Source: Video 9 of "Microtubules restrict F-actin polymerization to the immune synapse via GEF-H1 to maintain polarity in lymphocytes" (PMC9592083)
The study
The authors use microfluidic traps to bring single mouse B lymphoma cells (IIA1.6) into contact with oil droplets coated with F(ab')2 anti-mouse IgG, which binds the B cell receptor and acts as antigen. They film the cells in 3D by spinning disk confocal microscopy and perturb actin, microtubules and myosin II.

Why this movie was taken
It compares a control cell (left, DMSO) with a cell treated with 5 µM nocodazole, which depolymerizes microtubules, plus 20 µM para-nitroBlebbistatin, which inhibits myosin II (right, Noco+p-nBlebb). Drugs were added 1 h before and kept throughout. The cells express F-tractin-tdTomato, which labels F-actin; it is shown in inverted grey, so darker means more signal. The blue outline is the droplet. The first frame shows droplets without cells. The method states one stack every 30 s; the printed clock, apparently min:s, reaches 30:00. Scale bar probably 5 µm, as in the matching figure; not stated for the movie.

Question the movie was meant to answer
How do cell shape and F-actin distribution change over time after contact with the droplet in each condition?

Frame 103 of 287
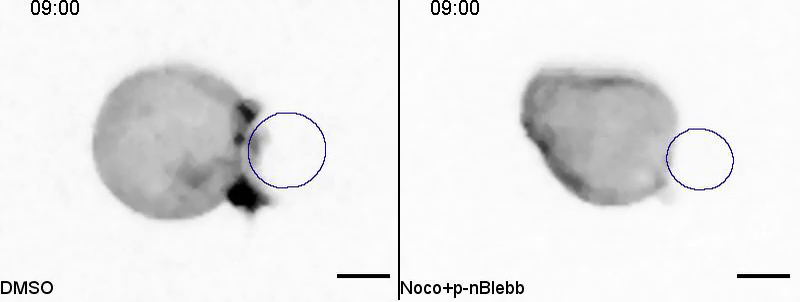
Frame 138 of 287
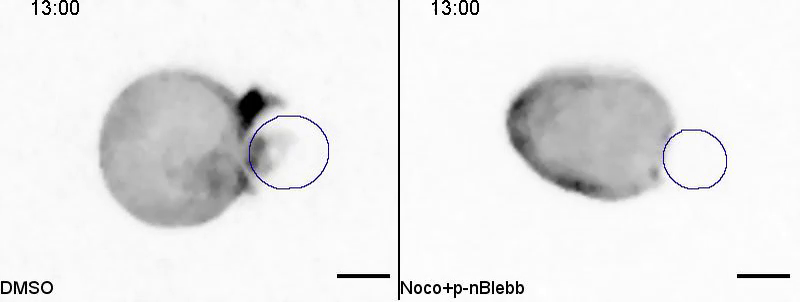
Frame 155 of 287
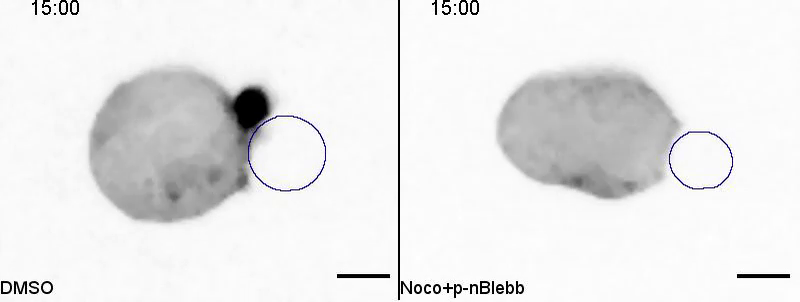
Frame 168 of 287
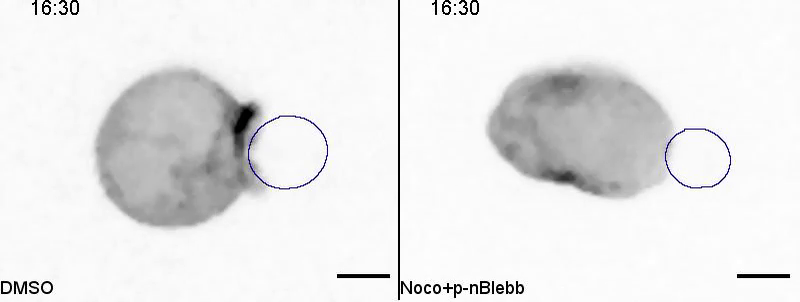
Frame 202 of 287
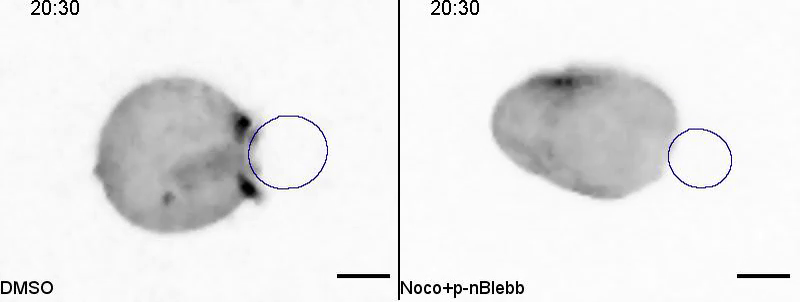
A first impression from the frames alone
Cortical F-actin keeps recurring every 2-3 min without microtubules and with the myosin II motor inhibited. Seen: F-actin condenses at the rear pole or one flank, fades, and reappears elsewhere on the distal cortex (rear 16:00, rear 18:30, one flank 20:00, opposite rear flank 21:00, flanks alternating 27:00, 28:00, 29:00, 30:00). Established: microtubule loss can cause cortical oscillations in other cells, usually explained by actomyosin contraction. Inference: persistence under para-nitroBlebbistatin suggests that the oscillator needs actin and its activators more than myosin motor force. RhoA freed by GEF-H1 is one candidate and a Rac/Cdc42 branched-actin wave another. Incomplete myosin inhibition is not excluded. Rotation and flank switching cannot be separated at this sampling.

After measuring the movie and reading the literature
Actin flips sides rhythmically in drug-treated B cell
In one B cell without microtubules and given a myosin inhibitor, bright actin patches switch between opposite sides of the cell about every 2 to 2.5 minutes, unlike the untreated cell beside it, but the movie cannot show that myosin is dispensable.

In the treated cell F-actin does not settle at the droplet. It condenses on one flank of the distal cortex, fades, and reappears on the other. I unwrapped the cortex of both cells into angle-by-time maps from 61 real time points. Bands recur irregularly, about every 2-2.5 min, in the treated cell and not in its DMSO partner. The spectral peak passes two nulls (p=0.034; p=0.004), although only one of three leading components passes alone. The flanks are in antiphase (r=-0.73), and their difference reverses after 1 min (ACF -0.82) and returns after 2-2.5 min. The observation stands for 1 of 1 testable cell given both drugs. A flat interior signal and antiphase within one cell argue against focus, exposure or bleaching; rotation in 3D and aliasing stay open.

The mechanism is untested. The decisive measurements (myosin force or pMLC, a Rho sensor, dose response, 3-5 s sampling, more cells) cannot be made from these files. The first reader inferred that actin and its activators matter more than myosin force. Against that, the cortex tends to move slightly inward as actin peaks, and dense actin sits in visible indentations, as in a contraction; but the effect is about 1 px and borderline at a stricter mask. Blebbing is lost under p-nBlebb, so force fell, yet completeness was not shown in what I read. Residual myosin and a myosin-force-independent oscillator cannot be separated.

Other movies give limited help. Alternation near 1 min, the sampling limit, appears in 1 of 2 nocodazole-alone cells (Video 6), without a significant spectral peak. A slowing by the inhibitor is therefore only a lead. The RhoA movies do not decide: RhoA WT plus nocodazole lacks antiphase, as does RhoA DN plus nocodazole. Video 10, the only other movie with this drug pair, is too short, so the slow rhythm is unreplicated.

The paper shows misplaced actin and argues for GEF-H1/RhoA-driven nucleation independent of myosin II, but plots time-averaged maxima and population means; I found no rhythm reported. Fig. 8 was not opened, only its caption and movie. The nearest paper I opened reports nocodazole-stimulated Rho oscillations that depend on GEF-H1 and are inhibited by interfering with myosin. Contractility of non-adhering cells without microtubules is also published. What remains is one B cell in which an antiphase F-actin rhythm persists under a myosin inhibitor: a new case of a known kind.

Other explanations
1. Myosin-force-independent Rho/formin-actin oscillator (about 25%). For: persistence in an inhibitor that stops blebbing; the authors favour nucleation over myosin. Against: slight inward movement with actin peaks; in U2OS cells interfering with myosin inhibited Rho pulses. Completeness of inhibition was not seen in the text I read.

2. Rac/Cdc42-Arp2/3 waves (about 8%). For: such waves exist in mast cells (abstracts). Against: no protrusion at the actin peak. Not tested.

3. Rocking or a rotating patch in projection (about 5%). Against: fading between sites, cell anchored at the droplet, little aspect-ratio jitter (SD 0.04). Not excluded without stacks.

4. Irregular flicker without a true rhythm (about 5%). For: variable intervals, PC tests mixed. Against: p=0.034, p=0.004, flank ACF.

5. Focus, bleaching, display or repeated-frame artefact (about 2%). Against: checks.

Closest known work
Nearest opened: PMC7710677 (Kamps 2020, passages). Nocodazole frees GEF-H1 and stimulates oscillating Rho activity followed by cortical myosin in U2OS cells; it states that interfering with GEF-H1 or myosin inhibits the pulses. Same: microtubule loss, cortical rhythm. Differs: adherent cells, Rho sensor, TIRF. Left as new: an F-actin rhythm, antiphase on two flanks, in one suspended B cell under a myosin inhibitor.

PMC2705188 (PLoS One 2009, passages): microtubule depolymerisation induces contractility in non-adhering cells; its references include Paluch 2005 (shape oscillations) and Pletjushkina 2001 (cortical oscillations after microtubule loss). No rhythm under myosin inhibition in the passages read.

Abstracts only: PMC9206115 (Rho/F-actin excitability), PMC11378572 and PMC10985548 (mast-cell actin waves), PMC2808253 (nocodazole in T cells).

Recalled, not retrieved (searches 28, 29 failed): Bornens 1989, periodic lymphoblast cortex oscillation without microtubules, probably the closest precedent; Costigliola 2017. Leads only.

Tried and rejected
Artefacts of focus, bleaching, repeated frames: rejected. Unidirectional wave: flank-to-rear lags weak, not found.

Results that went against the reading: (a) leading-component tests 0.17 and 0.58; (b) nocodazole alone in Video 6 has no significant spectral peak (p=0.644, 0.208), only the lag-1 flank result (p=0.005); (c) Video 8 RhoA WT+nocodazole has no antiphase (r=+0.11), though it has ACF -0.53 at 1 min, p=0.034; (d) RhoA DN DMSO shows weak antiphase (r=-0.30, p=0.020) and ACF -0.55 (p=0.015), and Video 6 DMSO r=-0.21 (p=0.039), so weak values are background; (e) Video 10 spectral p=0.928 and 0.276; (f) the radius effect falls to borderline at a stricter mask; (g) the RhoA CA series have missed time steps, so their timing is approximate. My earlier use of the RhoA DN+nocodazole cell as support for RhoA is withdrawn, because its RhoA WT control also lacks antiphase. The twofold tempo change is kept only as a lead.

